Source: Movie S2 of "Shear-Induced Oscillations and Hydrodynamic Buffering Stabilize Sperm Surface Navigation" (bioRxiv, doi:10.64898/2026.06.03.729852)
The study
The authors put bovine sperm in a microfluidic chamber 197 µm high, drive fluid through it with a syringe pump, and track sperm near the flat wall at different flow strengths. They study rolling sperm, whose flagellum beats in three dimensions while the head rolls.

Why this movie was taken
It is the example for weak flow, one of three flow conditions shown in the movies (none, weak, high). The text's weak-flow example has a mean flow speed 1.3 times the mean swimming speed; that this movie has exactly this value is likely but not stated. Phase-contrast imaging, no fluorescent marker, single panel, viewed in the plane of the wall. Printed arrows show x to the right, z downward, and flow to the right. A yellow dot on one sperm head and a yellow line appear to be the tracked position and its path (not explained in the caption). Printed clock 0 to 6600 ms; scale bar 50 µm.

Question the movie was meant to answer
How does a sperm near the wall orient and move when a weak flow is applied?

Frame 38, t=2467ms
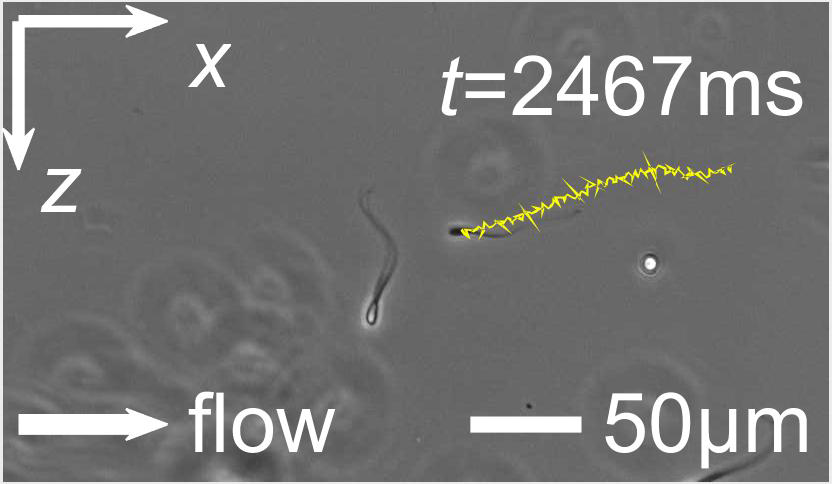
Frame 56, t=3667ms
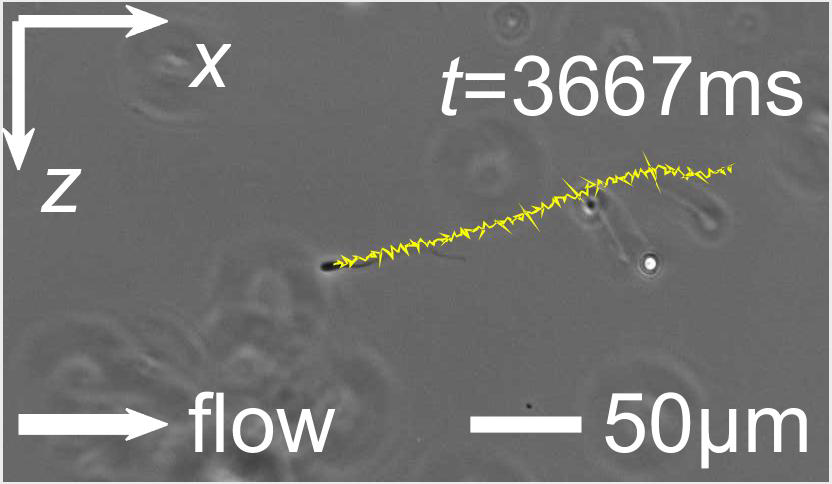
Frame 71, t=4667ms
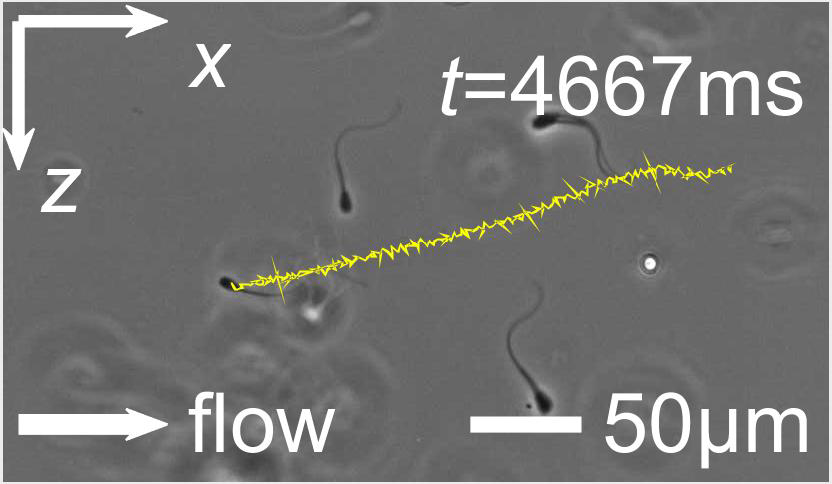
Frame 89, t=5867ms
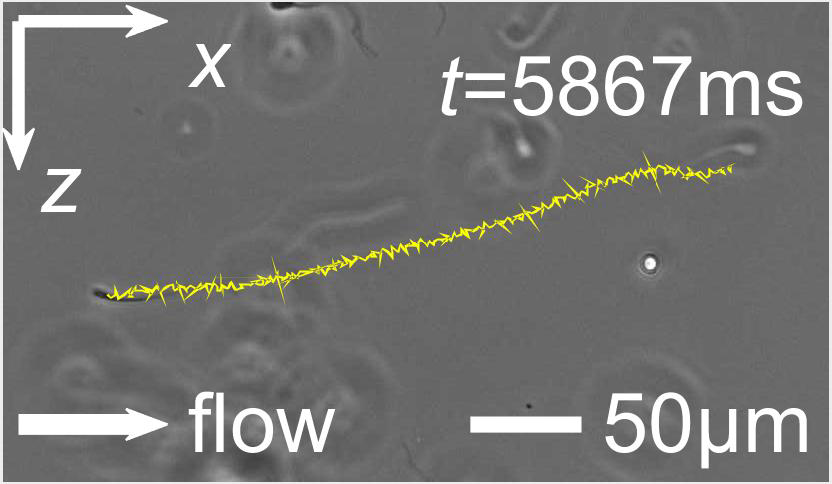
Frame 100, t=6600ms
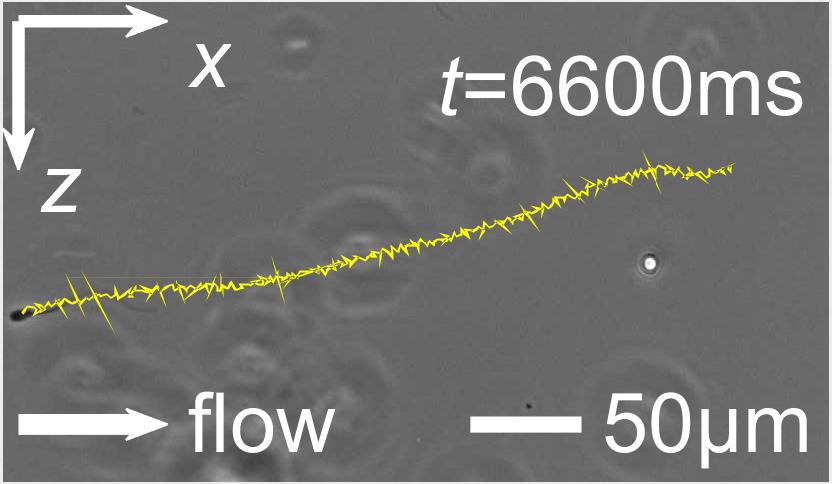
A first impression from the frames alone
Upstream alignment happens at landing, while cells already gliding at the wall hardly turn. The two-tailed swimmer arrives defocused, nearly stops, and goes from tail-crosswise at 3733 ms to tail-downstream by 3867-3933 ms, within about 0.2 s, then stays upstream-facing for about 2 s. Crosswise swimmers already in focus keep their course for 0.8-1.6 s in the same flow. Inference: a cell arriving head-first has its tail up in faster fluid and its head held, so it pivots like a weather vane, whereas a cell lying along the wall has little lever arm and turns slowly. Weak-flow rheotaxis could then depend on landing posture more than on a steady torque. This is one event, in an unusual cell.

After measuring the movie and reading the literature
One sperm swings upstream as it lands
In weak flow, one unusual two-tailed swimmer swung its tail downstream by about 50-60 degrees in roughly 0.13 s as it touched the wall, while four ordinary sperm already at the wall did not turn upstream, but this is a single event and the cause is untested.

Sperm near a wall in gentle flow tend to point upstream. The first reader proposed that the turn happens at landing, like a weather vane, while sperm already at the wall barely turn. It rests on one landing, in a two-tailed object, in Movie S2.

Three needed tests could not be run: no second usable landing exists, pitch was not measured directly, and the movie shows only one frame per 67 ms against a beat of about 21 Hz.

What is seen holds up. The object arrives defocused at 430-480 um/s, stops around frames 58-61, and then swims upstream at 80-100 um/s. Its head-to-tail direction, read by hand, is 48, 67, 25 and 9 degrees from downstream at frames 56-59 and stays within -3 to 14 until frame 65. The 59-degree change over two frames exceeds every comparable step in four residents (30 steps, largest 24) and in the same object after landing (9 steps, largest 36). None of the four residents turned upstream over 0.6-1.1 s; three drifted slightly the other way. An earlier automatic measurement had suggested that the turn was mere wobble; it was spoiled by the overlaid line and neighbouring objects, and was replaced.

Limits remain. The tail was already partly downstream before the cited start, and earlier heading is unreadable. While the body is steep, ordinary wobble could swell to about 18-25 degrees, and hand-reading error leaves a range of 19-96 degrees for the turn.

The proposed cause is plausible but inferred. The projected length at frames 56-57 suggests a pitch of 50-60 degrees, though defocus also shortens the visible tail. The authors' equation makes turning grow with pitch; at 58 degrees it carries the heading from 67 to 15 degrees in 0.13 s, at the usual 20 degrees only to 47. The lander also pointed to the side where wall-induced rotation helps, a small effect. Two flagella may matter too: the only other arriving object, an agglutinate, did not swim upstream.

The broader claim, that landing matters more than steady torque, is not supported. The paper describes a continuing torque balance, and perpendicular human sperm already in focus turn upstream gradually. The shear torque on a tail in faster flow is published, as is the tail swinging downstream. What is left is a single measured swing at landing, which the original 60 fps recordings could test on many ordinary sperm.

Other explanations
1) Wobble of a steep cell: its in-plane angle swings widely, and the drop to 9 deg merely marks it lying down with a heading it already had. About 25%. For: 10-14 deg of wobble becomes 18-25 deg at that pitch. Against: the angle stays near 12 deg for the six frames 59-64.
2) Two flagella or a doublet cause unusual drag and alignment. About 35% as a contributor. For: two flagella visible; clustered bull sperm align better, in viscoelastic fluid. Against: the other agglutinate did not swim upstream, but its tails point both ways.
3) The comparison is unequal in side: the lander had psi>0, where the wall rotlet term helps shear; residents had psi<0, where it opposes shear (inference). About 40% as a contributor, but only 33 deg/s, about 4 deg in 0.133 s, so it cannot make the whole swing.
4) Residents hold course because torques balance, not because they respond slowly. About 50%. For: near-straight crosswise tracks in Fig. 1b. Against: the paper's mean parameters predict about 100 deg/s of upstream turning at psi -72, which none of 4 shows; those cells must differ in pitch, wall distance or rotlet strength.

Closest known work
PMC4031982 (passages opened), nearest: bull and human sperm; at a surface the tail samples faster flow than the head, and the torque turns the head upstream against a chirality torque. Realignment after flow reversal takes about 5-10 s at low viscosity in cells already at the surface. Same mechanism; landing not treated in the passages read.
PMC9535079 (passages opened): states the model in which the high-drag head near the wall lets the tail swing downstream; clustered bull sperm align better, in viscoelastic fluid.
PMC4804285 (opened in part): human sperm already in focus gradually turn from perpendicular to upstream, against a general claim that residents hardly turn.
PMC8387022 (passages opened): upstream turning rate -A*shear*sin(angle) against intrinsic rotation; rolling sperm reorient on contact with walls.
PMC6668461 (abstract only): E. coli surface rheotaxis.
Left as new: one measured fast swing at the moment of landing. I found no paper comparing turning of newly landed and resident sperm, but the search covered PMC titles and abstracts only.

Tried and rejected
- My first reading, that the turn lies within wobble (27 deg net shift, permutation p about 0.09), is withdrawn: the masks missed tail under the yellow line and merged other objects, as the overlays in a check show. The automatic tail-end version in a check failed too, so tail ends were read by hand.
- The idea that ordinary 20 deg pitch explains the swing is withdrawn: it gives 67 to 47 deg in 0.133 s, not 9.
- Second arriving object rejected as a replicate because it is an agglutinate.
- Tracked rheotactic cell not measured: the yellow line covers it.
- Drift and duplicated frames excluded.
- Searches for landing-specific upstream alignment gave no direct match.

